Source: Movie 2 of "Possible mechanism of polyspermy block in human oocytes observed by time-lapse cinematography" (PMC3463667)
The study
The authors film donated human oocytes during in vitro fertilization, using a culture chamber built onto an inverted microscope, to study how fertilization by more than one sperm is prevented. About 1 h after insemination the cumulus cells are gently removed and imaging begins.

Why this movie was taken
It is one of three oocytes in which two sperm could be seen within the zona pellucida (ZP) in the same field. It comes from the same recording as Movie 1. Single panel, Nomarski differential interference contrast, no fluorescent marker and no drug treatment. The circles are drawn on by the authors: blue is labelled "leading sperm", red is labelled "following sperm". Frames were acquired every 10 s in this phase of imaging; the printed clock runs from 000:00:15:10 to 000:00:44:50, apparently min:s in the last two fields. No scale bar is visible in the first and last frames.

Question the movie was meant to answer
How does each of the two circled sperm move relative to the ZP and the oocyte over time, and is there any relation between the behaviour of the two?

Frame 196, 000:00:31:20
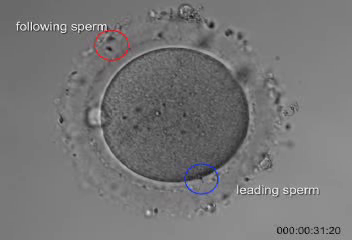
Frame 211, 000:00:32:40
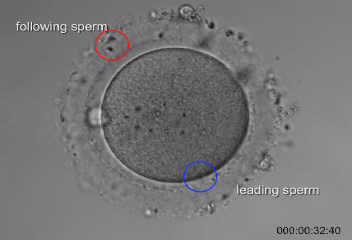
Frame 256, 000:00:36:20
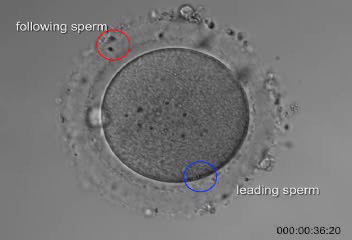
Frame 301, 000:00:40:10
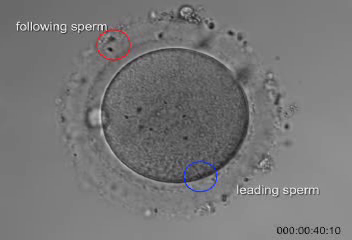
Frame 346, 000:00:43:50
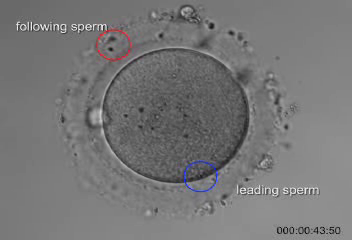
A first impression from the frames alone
The following sperm stops inside the zona within about a minute of the leading sperm's apparent attachment and does not resume. Seen: the follower creeps at a nearly constant pace for about 16 min, through the leader's stall and breakthrough, then holds its depth relative to zona particles from about 31:50 to 44:50. Established: fertilized human zonae still bind sperm but are penetrated less often (PMC1712232), whereas the mouse penetration block builds over tens of minutes (PMC12894720). Inference: if the leader caused the stop, a signal crossed the egg and reached mid-zona on the far side in about a minute, and it halted a sperm already embedded in its own track. That would differ from the usual picture of a block to new binding. The coarse cortical zone had left the follower's side several minutes earlier, so its passage does not explain the stop. Fusion is not visible, and loss of thrust by the follower would look the same.

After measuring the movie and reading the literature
Second sperm stops as first reaches egg
In one human egg, a second sperm creeping through the egg coat stops for good within about a minute of the first sperm reaching the egg surface, as the source paper already reports; the films cannot show that one event causes the other, and the timing could not be confirmed in the two other eggs.

What cannot be tested comes first. No movie shows a follower in an egg without a fertilizing sperm, and fusion, calcium and granule release are not visible. Cause is therefore open. The timing is clean in only one of three eggs.

In that egg the first reader saw correctly. The movie shows a second sperm inside the zona, the thick coat around the egg. I reduced the film to 179 true ten-second acquisitions and tracked both heads against nearby zona debris. The follower moves steadily and then stops abruptly near 31 to 32 min. A gradual slowdown fits much worse. The leader breaks through from about 29.2 min, touches the egg at about 30:50 to 31:10, and ceases inward motion at 31.7. Movie 1, the same egg without circles, agrees. The follower keeps its place beside the same debris to the end of Movie 1, to within about a pixel or two. One fit disagrees: a single break in depth alone falls at 34 to 35 min, later and looser, because inward speed rises before the stop.

Three details change. About nine pixels of the follower's travel ran along the zona and only four inward. The leader itself stood still for about nine minutes before breaking through, so a stalled sperm need not mean a fertilized egg; Fig. 3 draws a continued advance there. The coarse cortical band was still fading at the follower's side at 30 to 33 min, contrary to the first reader. It returned at 54 to 66 min without moving the follower, which makes it an unlikely driver.

The other two eggs do not settle the matter. In oocyte 3 the uncorrected stop looks compatible, but the egg shifts, and against zona landmarks the break ranges from 20 to 38 min. In oocyte 2 the follower is defocused, its depth appears to slow before attachment, and landmarks again disagree. I therefore withdraw them as support, without claiming that they refute the paper.

The stop, the distance between the sperm and a proposed fast zona block are all in the paper's text, captions and Figs. 2 to 4; the remaining figures add nothing. Fertilized human zonae are known to resist penetration (PMC1712232), so a block is plausible; its speed is the unusual part, since in mice penetration falls with a time constant of 48 min (PMC12894720).

The observation is real in this egg, already published, and less secure across eggs than the paper's ten-second claim suggests.

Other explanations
1. Chance stall or loss of thrust in a selected egg: for, the leader's own 20-29 min stall, one clean egg; against, the follower never resumes and the timing is close. About 45%. Test needed: stall rate of sperm in eggs without attachment; no such movie is available. 
2. Mechanical link as the leader breaks through: for, leader motion 29.2-31.7 min spans the stop; against, fitted egg radius stays 66.7-67.3 px and the stop survives zona-landmark correction. About 10%; this counts within the causal-link figure. 
3. Cortical granulation band: for, it overlaps the follower's side at 18-31 min and fades near the stop; against, its second pass at 54-66 min does not move the follower, though by then the sperm may be unable to move. About 5%. 
4. Drift, focus or overlay artefact: in oocyte 1 under 5%, since landmark-corrected Movie 2 and unmarked Movie 1 agree, although the follower image sharpens early on. In oocytes 2 and 3 it cannot be excluded: landmarks disagree by many minutes.

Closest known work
PMC3463667 (opened, the source): identical claim, same movie; nothing left as new in the finding itself. 
PMC1712232 (opened): zonae of fertilized human eggs still bind sperm but 19% versus 57% are penetrated; same direction, no real-time arrest of an embedded sperm. 
PMC12894720 (opened): live mouse eggs, penetration block time constant 48 min, fusion block 6 min; a different species, and it counts entry into the perivitelline space. 
PMC7155028 (opened): review; zinc sparks start a few minutes after sperm penetration. 
PMC7423145 (search result only): zinc reversibly blocks fertilization in Xenopus. 
Left as new: only the timing uncertainty, the mostly sideways path and the leader's own stall, each in one egg.

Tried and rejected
Exponential slowing instead of a stop: rejected by BIC in oocyte 1. Drift or circle overlay as the cause in oocyte 1: rejected with zona landmarks and Movie 1. Later resumption: none by tracking to the end of Movie 1. Cortical band as driver: second pass without effect. My first reading that oocyte 3 supports the timing: withdrawn after landmark tests. The paper's 10 s lag: not resolvable, since path-based and three-segment fits span about 30.3-33 min and depth-only fits run later. Tail beat: not measurable at this size and rate. Checks crashed and were redone.

